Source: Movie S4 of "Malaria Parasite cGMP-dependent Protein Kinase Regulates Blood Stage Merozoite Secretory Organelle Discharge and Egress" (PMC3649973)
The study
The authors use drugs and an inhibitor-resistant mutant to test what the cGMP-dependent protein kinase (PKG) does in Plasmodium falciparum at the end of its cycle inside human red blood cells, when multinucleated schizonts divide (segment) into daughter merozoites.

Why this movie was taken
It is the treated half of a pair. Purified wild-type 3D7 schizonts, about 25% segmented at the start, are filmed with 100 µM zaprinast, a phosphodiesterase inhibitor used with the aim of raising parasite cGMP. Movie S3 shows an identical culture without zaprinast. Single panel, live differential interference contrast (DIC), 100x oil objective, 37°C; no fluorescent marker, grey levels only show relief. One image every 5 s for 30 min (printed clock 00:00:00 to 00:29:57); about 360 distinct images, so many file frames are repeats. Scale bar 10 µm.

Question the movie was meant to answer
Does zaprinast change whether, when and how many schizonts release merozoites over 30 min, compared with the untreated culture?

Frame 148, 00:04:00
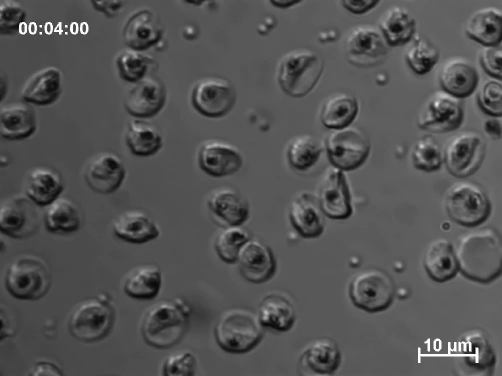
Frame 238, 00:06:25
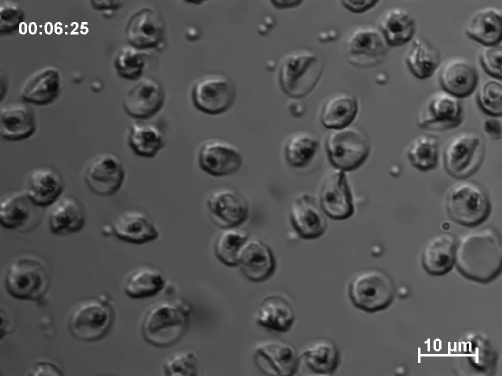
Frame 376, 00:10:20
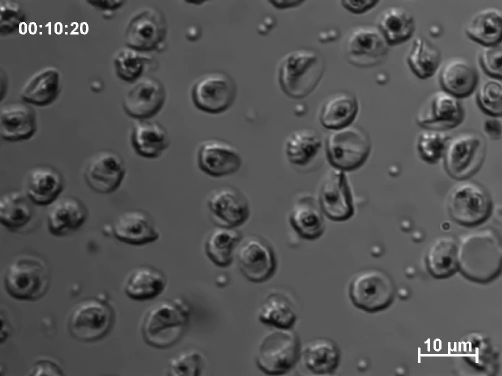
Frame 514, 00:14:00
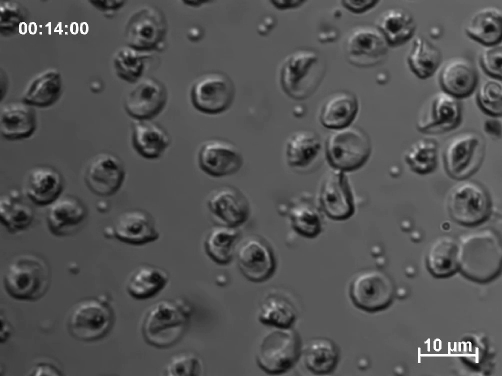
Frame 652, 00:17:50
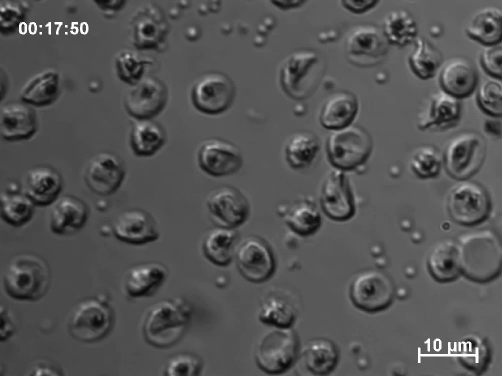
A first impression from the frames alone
Knob onset is spread widely but rupture is bunched, so the interval between them is not fixed. Seen: knobs appear by about 03:20 in the small parasite near the large oval cell, about 13:15 beside the teardrop cell, by 15:40 next to the tailed cell, and the flap cell buckles from about 16:40. They burst at about 23:30, 24:00, 18:40 and 24:45, giving waits from roughly 3 to 20 minutes. Inference: surface collapse may be a permissive state set by maturity, with a separate later trigger, perhaps a cGMP/PKG threshold, setting release. A simple countdown from knobbing would preserve the order and spacing.

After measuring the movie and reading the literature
Lumpy malaria-infected cells burst after unequal waits
In one 30-minute film, malaria-infected red cells that looked lumpy waited very different times before bursting and some never burst, but the start of lumpiness is judged by eye and unequal waits before release are already known.

Before malaria parasites leave a red cell, the infected cell changes shape, the vacuole membrane breaks and then the red cell bursts. The reader claimed that knobs appear at scattered times under zaprinast but bursts are bunched, so a later trigger, perhaps a cGMP threshold, sets release. The threshold is not tested by this film. Onset could not be scored blind or with a marker.

The bursts are real. I followed eight, from 18:43 to 29:03. Six fall within 3.5 minutes, but that is not unusual once the early lag is allowed for (0.12 over 18-30 min), so bunching is not established.

Onset is weaker. By eye six cells are lumpy within about three minutes; three burst 17-23 minutes later and three have not burst at the end. Two of eight bursts had essentially no knob stage. So the wait is not fixed, but knobbing is not shown to be required either. Two texture measures failed to separate lumpy from smooth cells.

A later test of sharpness steps cuts both ways. Against a null from seven smooth cells, the reader's times show real steps in A and B, a weak one in C and none in D. In A the step is a switch from lumpy to a sharp star; in B it is an earlier stage while the cell moved. The reader's 3-20 minute waits therefore mix two stages. The star switch is measurable in five of five cells; three burst 1-3 minutes later and two did not.

In the untreated film the two lumpy cells I followed waited about 7.5 and 24 minutes, so unequal waits occur without zaprinast. Lumpy cells are also present at time zero after a seven-hour PKG block (by eye, not counted). This fits lumpiness as maturity and a later PKG-dependent release, which I put at about 0.6.

The paper already proposes the mechanism: cGMP 'above threshold levels' activates PKG, zaprinast egress is blocked by PKG inhibitors, and segmented schizonts are the ones lost. I found no per-cell waits there. Elsewhere the nearest result is a flower stage of 6.8 ± 0.6 min SEM, n=55, with vacuole rupture to egress 446 ± 25 s, n=74; the implied spreads are broad.

What is left is small: two star-shaped cells that did not disperse, which stuck open clusters could explain. The finding is ordinary, with one correction: lumpiness and the sharp-star switch must be timed separately.

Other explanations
1. Onset mis-dated (cell movement, focus, left-censoring, two stages mixed). For: A is lumpy before 15:40; D has no step at 16:40 (-0.60); B was moving. Against: A and B steps are real; 3 of 6 early-lumpy cells never burst. About 0.25 as the whole story.

2. Two steps, with the second (sharp star) a near-fixed countdown. For: 3 of 3 that burst did so in 1-3 min. Against: E over 9.4 min, K over 3.7 min, an S3 cell about 11-13 min after tightening. About 0.1.

3. Fixed countdown from first lumpiness. Against: 3 of 6 unburst after about 27 min, while H and J wait about 0. Below 0.05.

Side issues, not exclusive of the above. (a) E and K may be opened clusters that failed to disperse, or damaged cells: about 0.4, untested. (b) One burst triggering the next: about 0.05, no excess clustering after the lag.

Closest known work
Nearest, opened: PMC3564835, Glushakova 2013. Control schizonts pass through a 'flower' form; pre-egress shape change 6.8 ± 0.6 min SEM, n=55 (SD about 4.4 min by my arithmetic). Same: shape stage, then release, unequal waits. Differs: no zaprinast, mean under 10 min.

PMC13183284, opened: vacuole rupture to egress 446 ± 25 s SEM, n=74 (SD about 217 s by my arithmetic); authors suggest two independent signals. Differs: membrane markers, C1 washout.

PMC5500368, opened: DIC contrast loss at vacuole rupture, a SERA5-regulated lag, time to egress 13.7 min SD 3.3 after PKG inhibitor washout; slow-dispersing clusters without SERA5.

PMC11731718: abstract only. PMC6368063 and PMC5380091: not available.

Left as new: only a description in one zaprinast film, waits of 17-23 min or more from eye-scored lumpiness, and 2 of 5 sharp-star cells not dispersing. 'Lumpy' here may start earlier than the published 'flower' stage, so the longer waits are not a contradiction.

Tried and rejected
Band-pass contrast in fixed regions: lumpy and smooth overlap. Blob count in tracked regions: same. Free-merozoite count: failed its positive control (0-3 in S4 where dozens are visible). First crops of B-D misplaced, replaced; tracking of H is off-centre, so H was read from a fixed window. Scan test: post hoc window. Sharpness step: usable for change within a cell, not for classifying cells; star times picked by eye.

